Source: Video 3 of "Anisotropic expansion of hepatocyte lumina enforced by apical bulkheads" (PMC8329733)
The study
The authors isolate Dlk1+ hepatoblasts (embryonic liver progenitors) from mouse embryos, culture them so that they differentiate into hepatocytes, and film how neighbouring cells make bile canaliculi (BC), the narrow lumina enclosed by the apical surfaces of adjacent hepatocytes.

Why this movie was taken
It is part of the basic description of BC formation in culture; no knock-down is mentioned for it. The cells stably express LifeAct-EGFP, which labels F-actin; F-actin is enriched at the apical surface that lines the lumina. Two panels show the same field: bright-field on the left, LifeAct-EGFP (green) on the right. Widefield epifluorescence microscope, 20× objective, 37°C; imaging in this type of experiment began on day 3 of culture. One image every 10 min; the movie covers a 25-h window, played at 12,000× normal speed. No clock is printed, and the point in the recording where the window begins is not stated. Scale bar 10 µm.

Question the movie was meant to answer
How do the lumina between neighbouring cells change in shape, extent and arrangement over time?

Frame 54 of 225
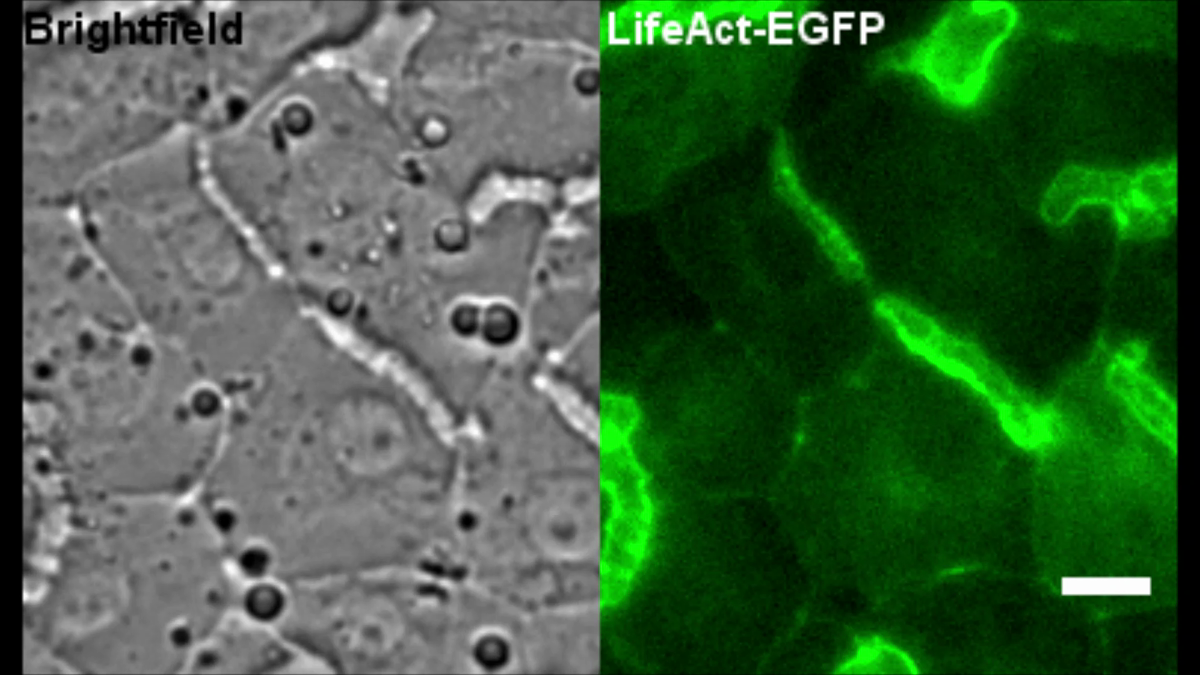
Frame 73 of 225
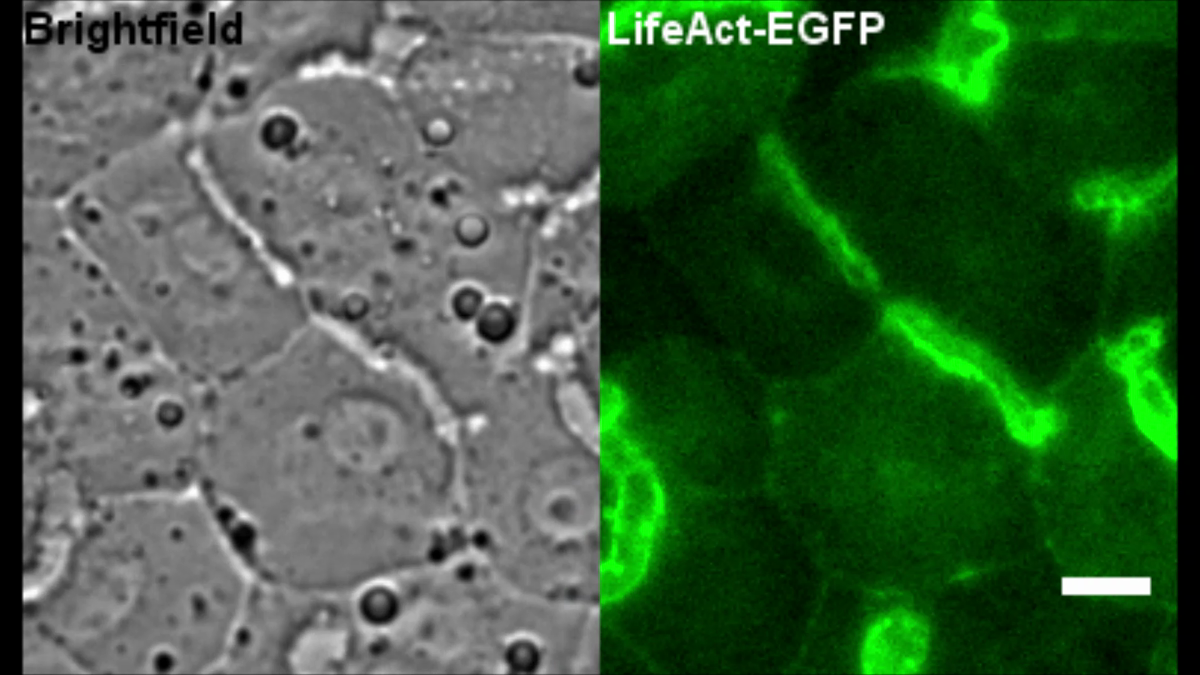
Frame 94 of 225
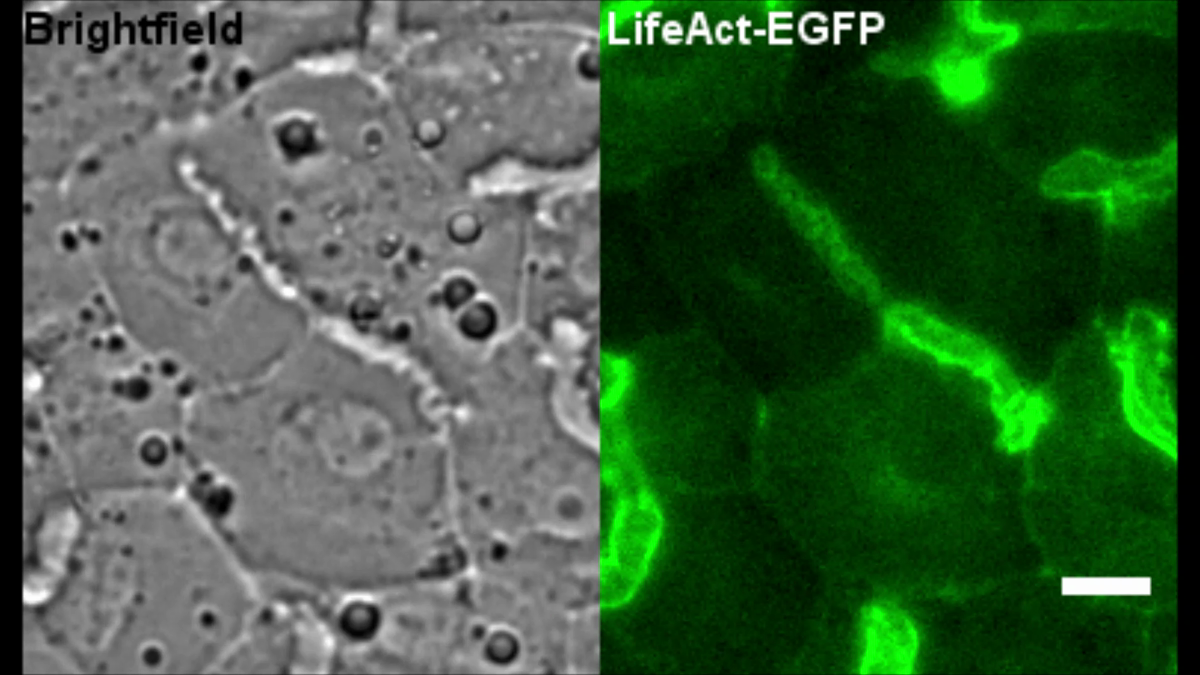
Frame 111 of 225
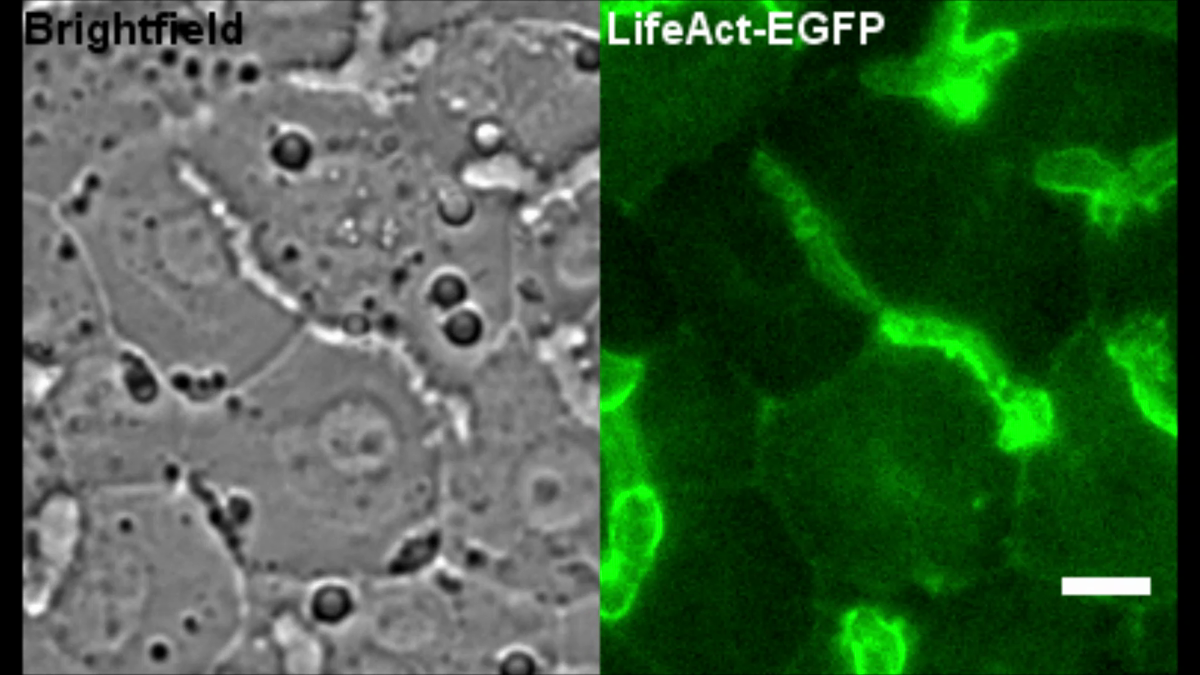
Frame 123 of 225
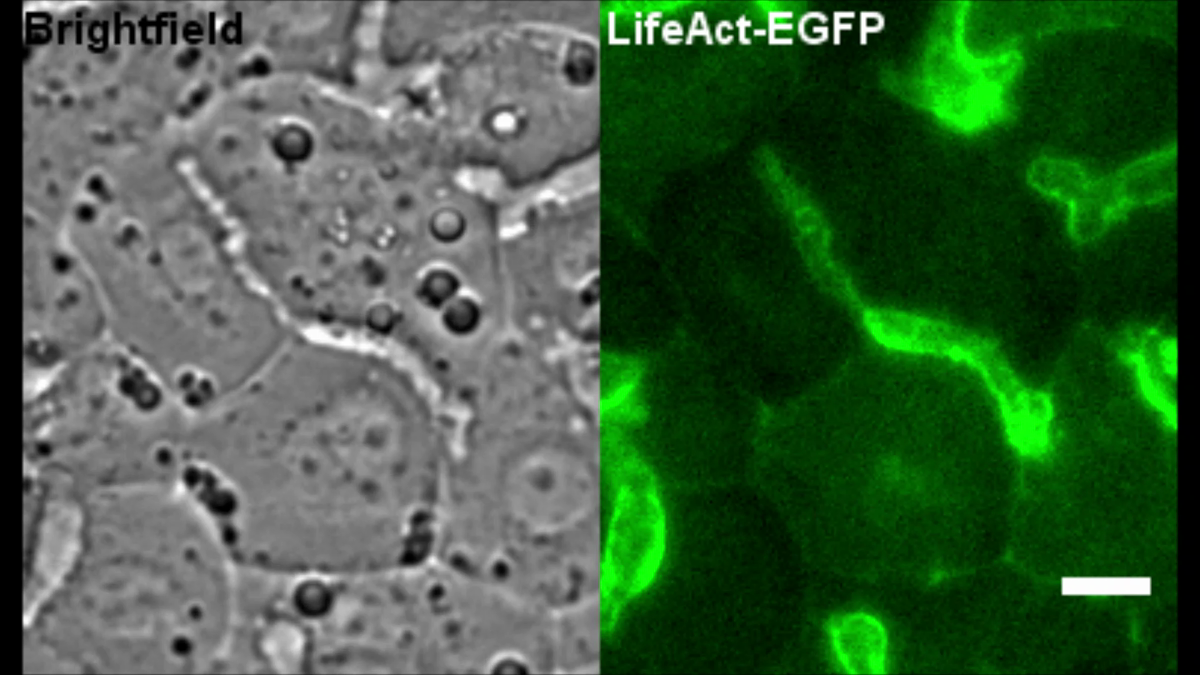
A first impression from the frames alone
Lasting branches arise where cell borders meet, while bulges from lumen side walls disappear. Seen: the protrusions that last (the third-cell arm from about frame 173, the two far-end prongs and the Y's lower arm) all run along cell borders, and the node and far-end fork sit where borders meet. Round buds on side walls (frames 10, 181, 199 and the clusters described in the notes) disappear within an image or a few. Inference: in this culture, canaliculi may branch by pushing an existing lumen through a three-cell corner into a neighbouring border, not by sprouting from the wall. Blebs would then be a pressure response rather than branch precursors. The third arm also gives two cells a shared lumen on a border where none was visible before.

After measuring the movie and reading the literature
Bile channels branch at three-cell corners
In cultured liver cells three of three bile-channel branches that formed while being filmed arose where three cells meet, as the paper itself says, while small side bulges mostly vanished within 10-30 minutes; but one long arm on a cell border also shrank to a third of its length, so lying on a border does not make an arm permanent.

Tests that the claim needs but that could not be run come first: no junction or membrane channel exists in this movie, and there was no blind, like-for-like scoring of corner and wall protrusions against chance. The test that could be run on permanence came out against it. In V4 the original arm, lying along a border, shrinks from 23.9 to 7.7 µm. In this movie the Y's lower arm shortens before it grows, the fork's lower prong is longest near f136, and buds also vanish close to corners.

What is seen: three branches formed on film, all three at a three-cell corner. The border between cells 1 and 3 is bare until about f139; as the two central lumina join at its corner, actin extends along it, from 0-0.7 µm at f127-136 to 6.7-7.9 µm at f217, starting earlier than the first reader said. The lower lumen already ends at a corner at f1 and later has two prongs on the adjoining borders. In V4 a lumen forks at a corner along two borders seen beforehand in bright-field. Dense viewing of V1, V2 and V4 found no lasting mid-wall branch.

Side buds are brief in two lumina. In the upper lumen 31 of 35 detected runs last one 10-min image and none more than three; three of four known buds were detected, and one of four presumed quiet frames was not quiet. In V2 ring-shaped buds come and go within about 20 min. They sit mostly on one side in both lumina, which shared luminal pressure alone would not predict.

The explanation is ordinary. A canaliculus is bounded by two facing cells, so once it fills their border its end is at a corner and it can continue only onto another border; a side bulge enters one cell and is a bleb (inference). The mechanism, including pressure, is untested here.

The source paper reports the core: lumina span the contact, then fuse 'or branch at a three-cell contact', and Fig. 2b draws this very movie including the fork and the third arm. Fig. 1d' shows a bulge reabsorbed and Fig. 3a a three-cell branch by EM. Inward blebbing under imposed pressure was published later (PMC9930133). What remains as new is small: bud lifetimes and one-sidedness in two lumina, and one arm in V4 that retracts while its daughters grow. I score it as in the source paper, with low interest.

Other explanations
(1) Geometric necessity without a selection process: a lumen filling a border can only lengthen at its ends, which are corners. FOR: the lower lumen ends at the corner at f1; the paper says lumina first span the contact. Compatible with the main reading and removes most of its surprise; 0.8.
(2) A separate new lumen on the third border that later fuses. FOR: these cells start several lumina. AGAINST: the bright segment is continuous with the node from its first appearance; 0.08.
(3) Border shrinkage or cell movement makes the arm look longer. FOR: path falls from 15 to about 9 µm before growth, so the corner moves. AGAINST: path 9-10 µm while the arm goes from about 2-3 to 7-8 µm; 0.1 as sole cause.
(4) Buds are focus, drift or compression artefacts. FOR: most last one image. AGAINST: one-sided rings while the rest of the wall is sharp, seen in two movies; 0.05.
(5) Buds are actin-coated vesicles beside the lumen rather than blebs of it. FOR: closed rings. Widefield cannot separate these; 0.2.

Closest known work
Nearest: PMC8329733 (source, opened): same movie; states branching at three-cell contacts and shows a reabsorbed bulge.
PMC9930133 (opened, passages): fluid microinjection makes the apical membrane bleb into the cytoplasm after about 20% dilation; cites Gupta et al. 2017 for inward blebs from ruptured cortex in cholestasis (not found or opened). Same: inward apical blebs. Differs: imposed pressure, no link to branching.
PMC11607689 (opened by keyword): same culture; nothing on lumen branching found.
PMC10481669 and PMC4867683: listings only. A tricellulin/angulin search gave no hepatocyte lumen branching paper.
LEFT AS NEW: only bud lifetimes in two lumina, their one-sidedness, and one retracting arm in V4.

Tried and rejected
Opening-based bud detector missed f181 and f187, discarded. Early right-wall residuals of 3.6-5.5 µm are segmentation errors. Fork tip trace too noisy to stand alone. Y-arm lengths at thresholds 90 and 105 fail late because the arm dims. More left hits with time (6, 9, 25 per 50 images) not read as an effect of fusion: dimming and one lumen. Not run: vertex-against-wall chance model, blind scoring of all protrusions, any junction-marker test (no such channel). V7 and V8 not used as controls because knock-down changes lumen shape.

